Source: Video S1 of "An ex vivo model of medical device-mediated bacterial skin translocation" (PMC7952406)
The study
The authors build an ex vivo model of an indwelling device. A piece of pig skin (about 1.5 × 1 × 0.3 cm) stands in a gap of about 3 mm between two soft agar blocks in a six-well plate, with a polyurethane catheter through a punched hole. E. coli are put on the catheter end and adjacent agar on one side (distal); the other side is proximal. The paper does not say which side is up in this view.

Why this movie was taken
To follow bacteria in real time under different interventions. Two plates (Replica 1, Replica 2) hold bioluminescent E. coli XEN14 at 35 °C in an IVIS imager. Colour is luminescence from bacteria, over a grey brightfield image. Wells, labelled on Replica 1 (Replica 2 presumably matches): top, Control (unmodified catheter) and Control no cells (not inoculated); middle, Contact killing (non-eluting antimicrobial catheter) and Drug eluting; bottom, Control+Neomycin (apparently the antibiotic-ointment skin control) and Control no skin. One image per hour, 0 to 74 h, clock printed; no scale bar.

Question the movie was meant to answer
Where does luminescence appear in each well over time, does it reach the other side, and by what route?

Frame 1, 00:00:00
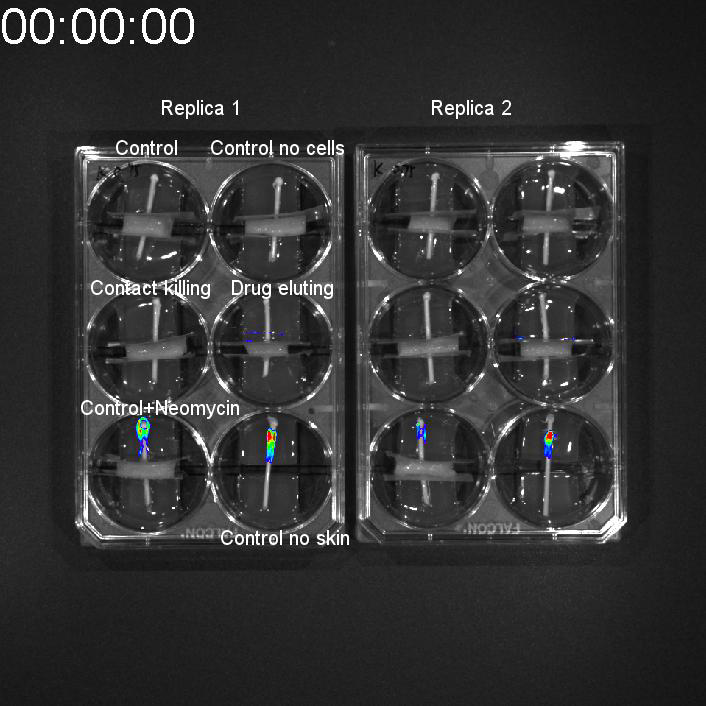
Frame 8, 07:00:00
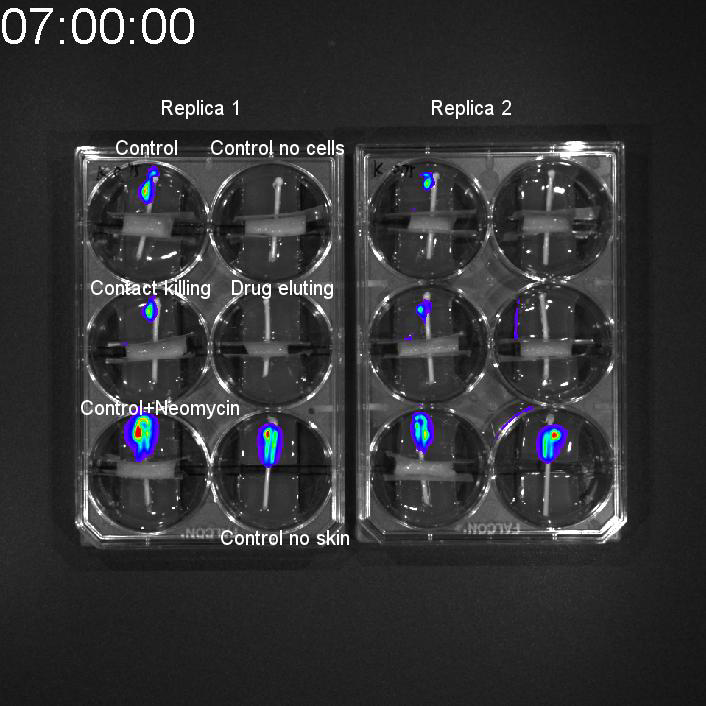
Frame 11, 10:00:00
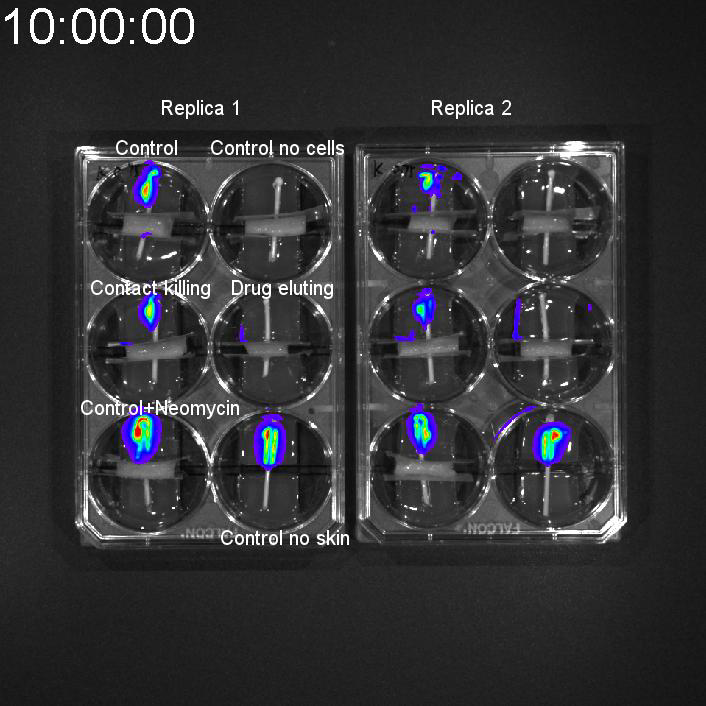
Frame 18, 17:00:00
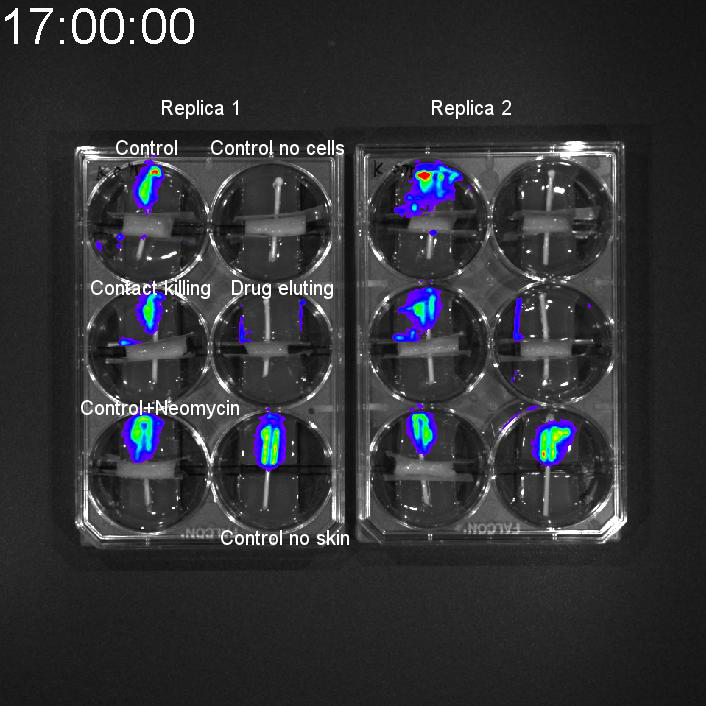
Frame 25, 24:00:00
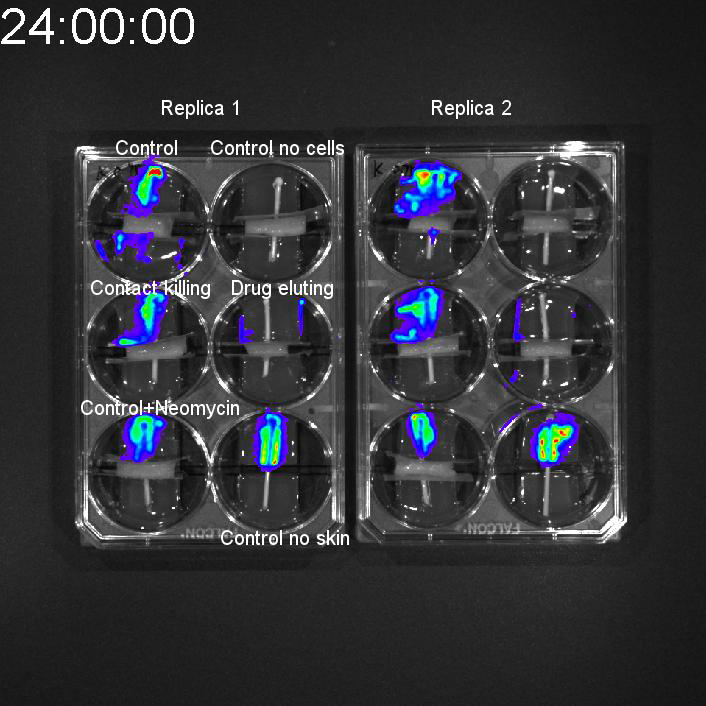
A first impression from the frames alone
Proximal founders probably crossed within the first hours, well before they became visible. Seen: the distal Control population becomes sustained only at about 5 h, yet a spot at the proximal catheter exit is clear by 9-10 h in both plates, while the catheter between them stays dark. Inference: the seeded distal cells themselves needed about 5 h to become detectable, so a sparser group visible 4-5 h later must have been founded early. Wicking or swimming through a fluid film in the hole fits better than a slowly advancing biofilm front. Cells carried over while the catheter was threaded or inoculated would give the same picture. Contact-killing wells show no exit spot, which either supports a catheter-surface route or reflects killing of the founders.

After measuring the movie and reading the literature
Early exit glow is real; crossing time unknown
In both untreated wells a faint glow appears where the catheter leaves the skin about 9 hours after bacteria were put on the other side, but because the colour scale changes over time the movie cannot tell whether they crossed in the first hours or shortly before the glow appeared.

Bacteria placed on the outer side of pig skin must pass the tight contact between tissue and catheter to reach clean agar. The first reader saw a spot where the untreated catheter leaves the skin and argued that its founders crossed within the first hours. The tests that would date the crossing (hourly plating, non-motile cells, beads, a fixed photon scale) cannot be run from this movie.

The spot is real. It appears at 9 h in 2 of 2 Control wells and, by 24 h, in 0 of 8 other skin wells. In Replica 2 it persists and grows; in Replica 1 it is absent at 14-16 h and returns at 17 h.

The clock behind the inference fails. Distal Control cells are coloured at 1-3 h, drop out at 4 h and return at 5 h, in Replica 2 on the agar beside the catheter. The published panels show why: the lower colour limit is 6.22e6 at 0 h, 4.54e7 at 12 h and 8.77e7 at 24 h. Five hours is not the time seeded cells need to become detectable, and the exit spot was judged against a different floor.

Even a fixed floor would leave the date open. If both sides grow equally fast, the same fraction crossing early or late gives the same final ratio. Distal signal rose about threefold from 5 to 6 h, assuming a constant scale maximum, so a modest transfer at 7-8 h could show at 9 h.

Some signs suit crossing ahead of the visible patch: the Replica 1 distal edge is nearly static from 9 to 16 h, short of the exit. But a rising floor could hide an advancing edge, and tissue hides the channel. Against a clear lead, pixels at the distal skin face appear in the same hour as the exit in both Controls.

Piped light is disfavoured, not excluded. Neomycin wells with bright distal cells show no exit spot, and Replica 1's spot vanishes while its distal patch holds; yet in Replica 2 the two areas rise together (r=0.96). Threading carry-over is largely excluded, since the catheter was placed before inoculation; wicking while the drop was wet is not. Contact-killing wells cannot inform on route, because that antimicrobial quenched the light. Replica 1 also gains proximal spots at the holder and well edge at 14-16 h, so later colonisation may not be by the interface alone.

The paper already reports proximal luminescence at 12 h and infers the interface route. New here are the 9 h onset in two wells and the scale warning. Founding within 4 h remains possible, about 0.35; swimming, wicking and film growth are untested.

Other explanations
1. Larger group crossing late (about 6-9 h). For: distal surge at 5-8 h; distal-face signal at 7-9 h, before or with the exit. Against: nothing decisive. About 0.45.
2. Carry-over while threading. Against: Methods place catheter and sealant before the inoculum is pipetted. Splash or wicking while the 5 microlitre drop was wet is not excluded; that would be a form of early founding. Threading itself about 0.03.
3. Reflected or piped light. For: R2 correlation 0.96. Against: 0 of 2 neomycin wells show an exit spot although each has skin, catheter and comparable or brighter distal signal at 9 h; the R1 spot vanishes while its distal area stays about 1,010-1,060 px. No sealed light source was tested. About 0.08.
4. Compression or display artefact. Against: thresholds 30-180, empty wells. The exact hour and R1 gap may still be floor effects. About 0.03.
5. Other routes. By 14-16 h R1 also has spots at the left sample holder and well edge on the proximal side; the holder spot soon outshines the exit. This does not explain the 9 h exit spot but speaks against the interface being the only later route.
6. Contact-killing absence as route evidence. Not usable: the paper reports quenched light with bacteria visible proximally. Its distal face was reached at 9 h (R1) and 6 h (R2), yet 0 of 2 show an exit spot; R2 does show proximal pixels away from the exit from 25 h (24 px), so quenching is not complete and killing, quenching or delay cannot be separated.

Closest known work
Nearest, opened: PMC7952406 (source), same event, stated at 12 h. Left as new: only an onset about 3 h earlier in 2 of 2 wells, and the scale caveat.
PMC11353059 (opened, passages): E. coli and S. aureus travelled the full outside of a control catheter in an agar urethra in 24-48 h. Same extraluminal migration; no skin, longer channel, coarser times.
PMC12033313 (opened, passages): theory of catheter colonisation as a spreading wave; notes that with fast migration and slow growth the delay is growth after arrival, and models contamination at insertion. Same logic, for the bladder.
PMC10696051 (abstract only): time to reach a threshold population depends on founder number and growth rate. PMC7214458 (abstract only): E. coli swim well in narrow channels. PMC12632270 (abstract only): surface migration without propulsion. Leads, not tests of this case.

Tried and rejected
5 h as a detection clock: rejected, colour at 1-3 h and a moving floor. Founder number from photons: not possible, no scale between 0 and 12 h. Light leak: neomycin wells and R1 against, R2 correlation 0.96 for; disfavoured, not excluded. Order of distal face and exit: tested, same hour in both Controls. Faint chroma near the R1 exit at 2 h (maximum 9 units): a compression block, not counted. Contact-killing as a negative control: rejected because of quenching. First contact-killing regions overlapped neighbouring wells; remeasured.

